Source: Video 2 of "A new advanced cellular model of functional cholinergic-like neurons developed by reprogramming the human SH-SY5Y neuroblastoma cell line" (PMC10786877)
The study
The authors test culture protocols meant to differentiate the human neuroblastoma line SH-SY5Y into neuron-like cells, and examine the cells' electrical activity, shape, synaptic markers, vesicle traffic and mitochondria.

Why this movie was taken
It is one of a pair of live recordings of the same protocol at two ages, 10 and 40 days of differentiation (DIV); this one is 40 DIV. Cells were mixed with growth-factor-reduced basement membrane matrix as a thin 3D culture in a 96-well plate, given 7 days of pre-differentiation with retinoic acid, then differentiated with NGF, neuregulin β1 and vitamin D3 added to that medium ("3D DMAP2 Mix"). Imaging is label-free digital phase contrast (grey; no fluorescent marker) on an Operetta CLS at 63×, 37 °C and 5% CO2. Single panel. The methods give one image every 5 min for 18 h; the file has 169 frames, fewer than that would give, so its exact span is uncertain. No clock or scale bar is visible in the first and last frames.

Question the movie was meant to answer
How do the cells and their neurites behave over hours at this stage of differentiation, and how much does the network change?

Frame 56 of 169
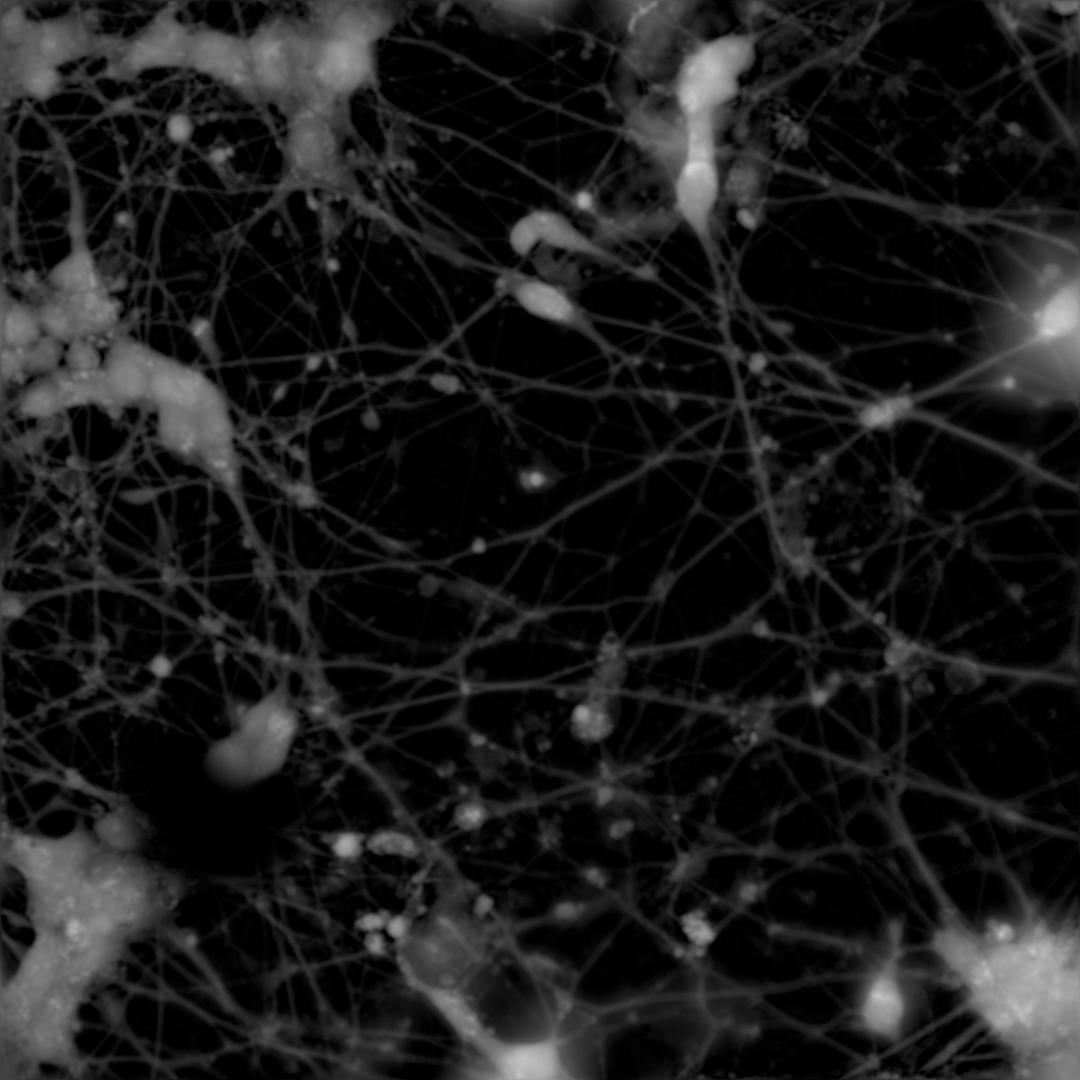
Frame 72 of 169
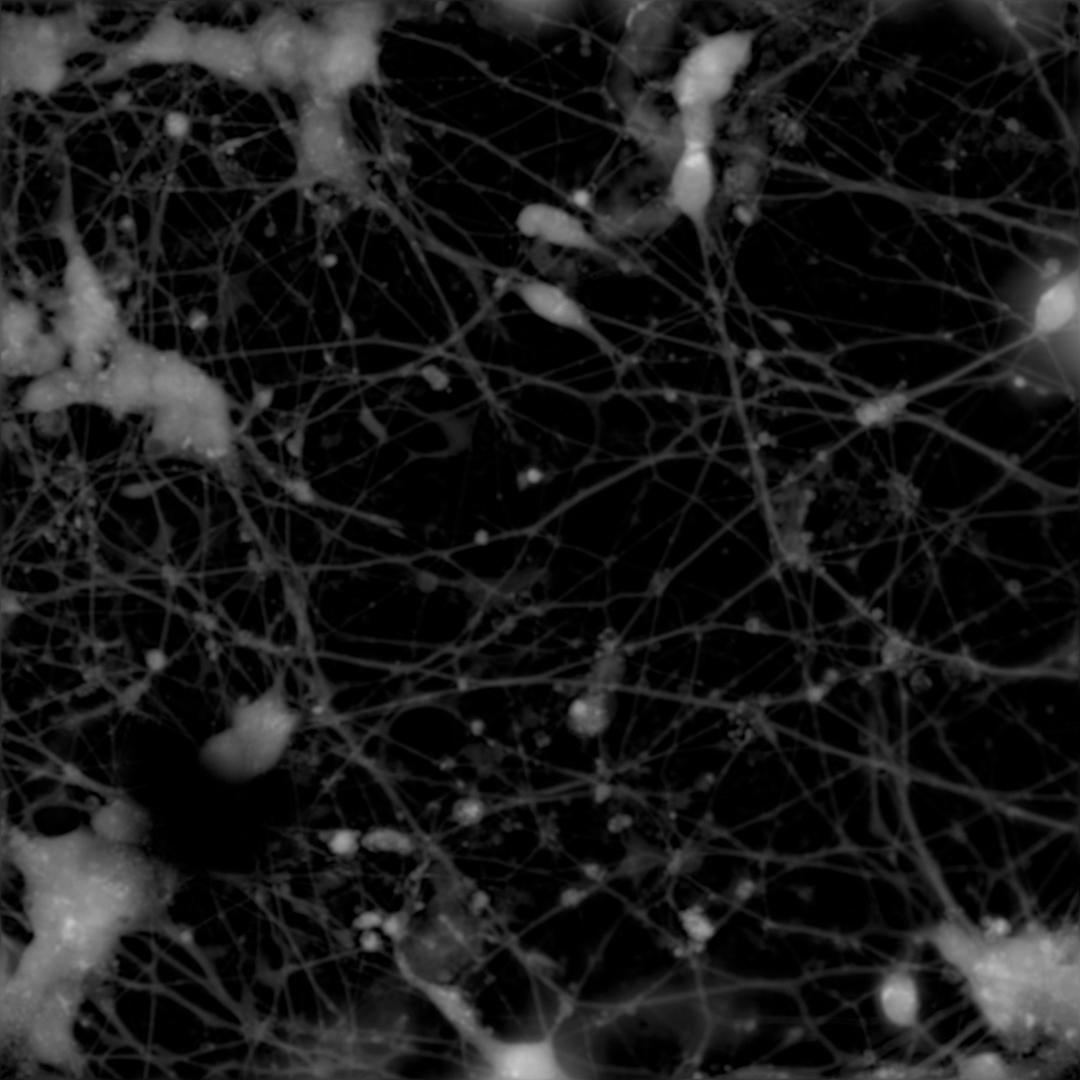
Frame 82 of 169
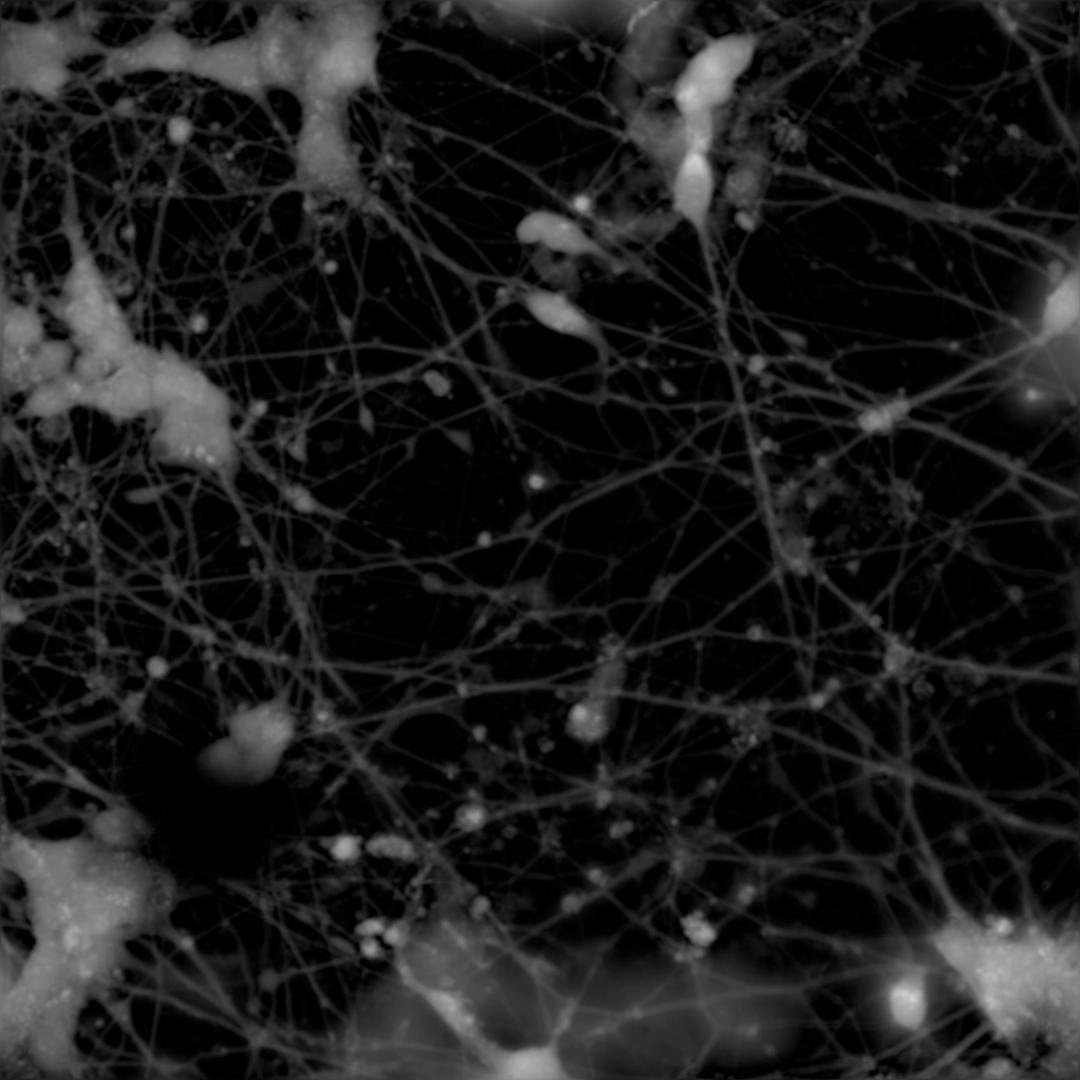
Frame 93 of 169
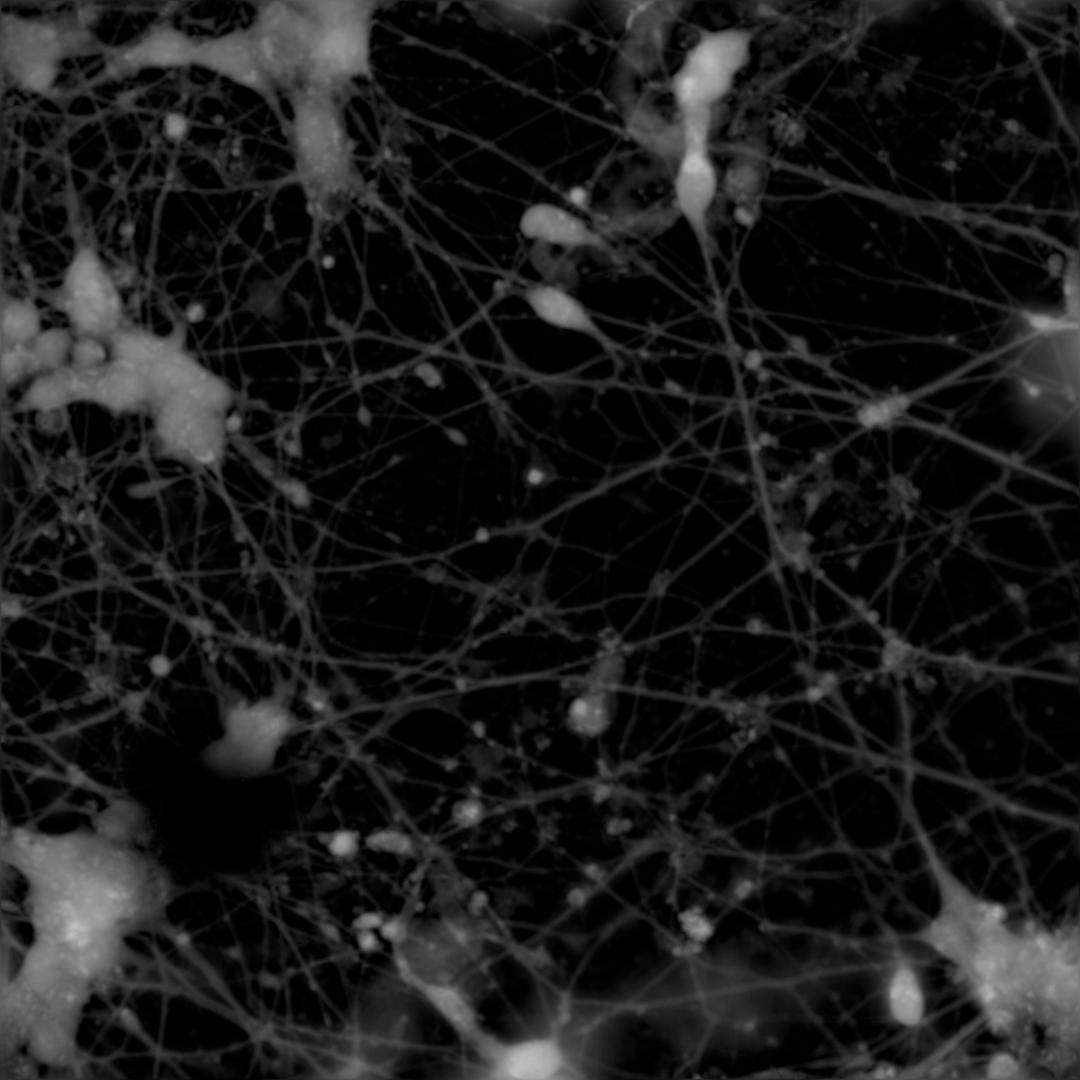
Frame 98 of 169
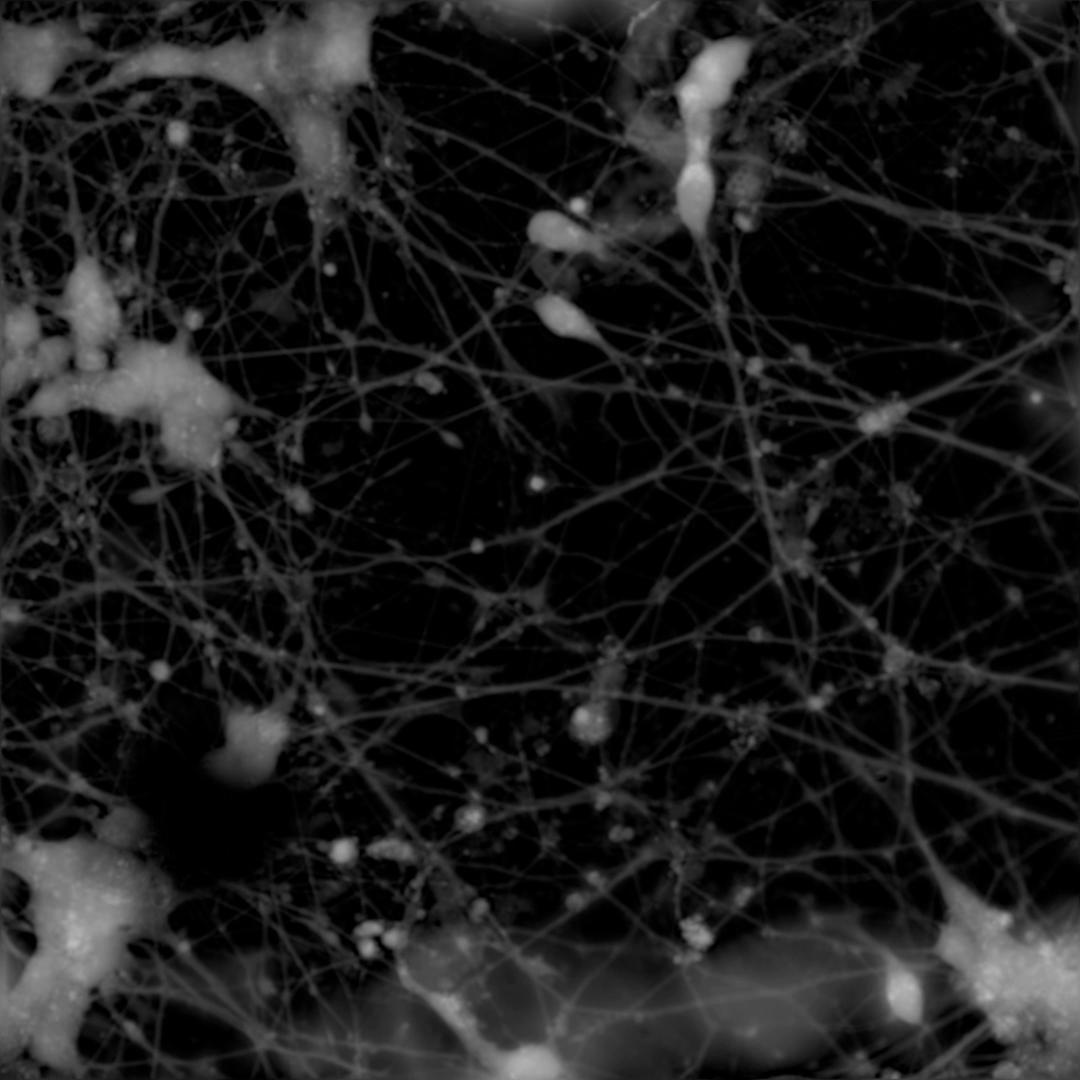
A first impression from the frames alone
A small elongated body appears to travel along a neurite into the left clump and dock on its flank. Seen: in the close-ups a compact rod-like body lies in the mesh at about frames 58-63. It lies nearer the clump at 67-77, beside it at 82-86, and against its flank at 91-98. After that it is hard to separate from granules on the clump surface. Neighbouring beads and the rod-shaped bead on the transverse neurite barely move, so drift does not explain it. The notes do not mention it. Inference: it could be the bulb of a neurite retracting into its soma, a travelling swelling or cargo packet, or a dead-cell fragment towed in and perhaps taken up. Bodies at a nearby node in frames 34-53 may be earlier positions of the same object, but identity across those frames is uncertain. Directed inward movement would show a dynamic process within wiring that otherwise looks stable.

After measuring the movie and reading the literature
Two fibre swellings travel, merge, dock on clump
In one spot of a 40-day culture of neuron-like cells described as structurally stable, two small bright swellings slid along the same route for about five hours, appeared to join, and docked on a cell clump, most likely because a nerve branch was being pulled back in, although part of the fibre disappeared only later.

First, what is not settled. The decisive test for retraction is whether the fibre goes as the body passes, and the result is mixed. One stretch stayed for about 15 frames and then vanished; another dimmed, recovered, and was lost only after frame 115. Whether both bodies belong to one cell, fuse, or enter a soma cannot be tested without a membrane label. This is one event in one movie.

The paper uses this 40-day movie to argue that neurites have become structurally stable. Mostly they have: the median long-lived bright spot ends 6 px from its start. The route into the left clump is an exception.

The first reader saw one rod travel in between frames 58 and 105. Every-frame, drift-corrected views show two bodies and an earlier start. A triangular node with forked processes lets go of its outer processes and rounds up by frame 35, then moves 189 px to the clump by frame 91. A smaller body runs 30-60 px ahead on the same route and stalls at a branch point. The follower pauses, sprints, and meets it near frame 70; the kymograph shows two lines becoming one. The joined body's area equals the sum of the two at five of five thresholds; its signal does so at three of five and is ambiguous at the two highest. It pauses again, then docks, and a granule persists at the clump edge. Neighbours moved only 2 px, so drift and clump growth are excluded.

The likeliest account is withdrawal of a branched neurite with retraction bulbs. The origin as a collapsing branched node, the brightening stem, the beaded strand and the eventual loss of one stretch (matched by 2 of 250 control segments) favour it. A swelling travelling on a lasting fibre is the main rival: 2 of 10 other movers in this movie, and one in Video 1, do that. A third mover here is a single body whose fibre does go.

Retraction bulbs returning to the soma are known, faster, from NG108-15 cells (PMC3705140). The source text, the figures viewed (1-4, 6, S2) and the legends do not mention this event. What may be new is only the joining of two bulbs, seen once. It qualifies 'structurally stable' modestly. Next step: sparse membrane label, and counts of such withdrawals across fields at 10 and 40 days.

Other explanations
1. Travelling swellings or cargo on a neurite that itself persists (about 20%). For: part of the route outlasts the bodies; 2 of 10 other movers in this movie and one in Video 1 do this. Against: start from a branched node that collapses; thickening stem; later loss of one stretch. Mean speed about 0.002 um/s vs about 0.43 um/s for the paper's vesicles (Fig. 4E read by eye).
2. Severed or dead-cell fragments pulled in and perhaps engulfed (about 12%). For: round, bright, a granule persists at the clump edge. Against: B is continuous with a branched neurite node before moving. A cut distal branch would be a mixture with the main account.
3. Small migrating cell (about 2%): bodies are about 10-15 px (2-3 um), far below soma size.
4. Drift, focus or unrelated beads (about 1%): excluded by static neighbours and kymograph.

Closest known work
PMC3705140 (passages read): in NG108-15 cells a growth cone condenses into a club-shaped retraction bulb, moves to the soma as the neurite withdraws, merges into the soma's cytoskeleton on full retraction, and may leave retraction fibres. Same: rounding of a spread end, withdrawal, trailing strand, arrival at cell bodies. Differs: faster (up to 9.6 um/min; mean of maxima 4.2), labelled cytoskeleton, no joining pair in the passages read. Left as new: one slow joining pair in a 40-day SH-SY5Y network.
PMC3561303 (passages read): axon retraction in cortical cultures after N-cadherin loss, by before/after morphology.
PMC5641356, PMC3164175 (abstracts only, not opened): ligand-induced neurite retraction.
No report of two bulbs joining came up, but searches cover open titles and abstracts only.

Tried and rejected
Drift and bead swapping. My first fade measure for the outer stretch (51 -> 12) was withdrawn: its 31-40 window contained body B itself. The 8-px aperture intensity was rejected because it truncates the larger body. Control segments gave 0 of 250 (frames 31->41, ratio 0.24 or below) and 2 of 250 (61->91, ratio 0.17 or below) as strong fades, but the first comparison inherits the body-in-window problem. The tracker's top-ranked path (317,347)->(250,403) splices A and B; the equal 87 px track was then inspected and is a separate single body. Other V2 and V1 movers were nodes shifting, beads on persisting fibres, or bending fibres.

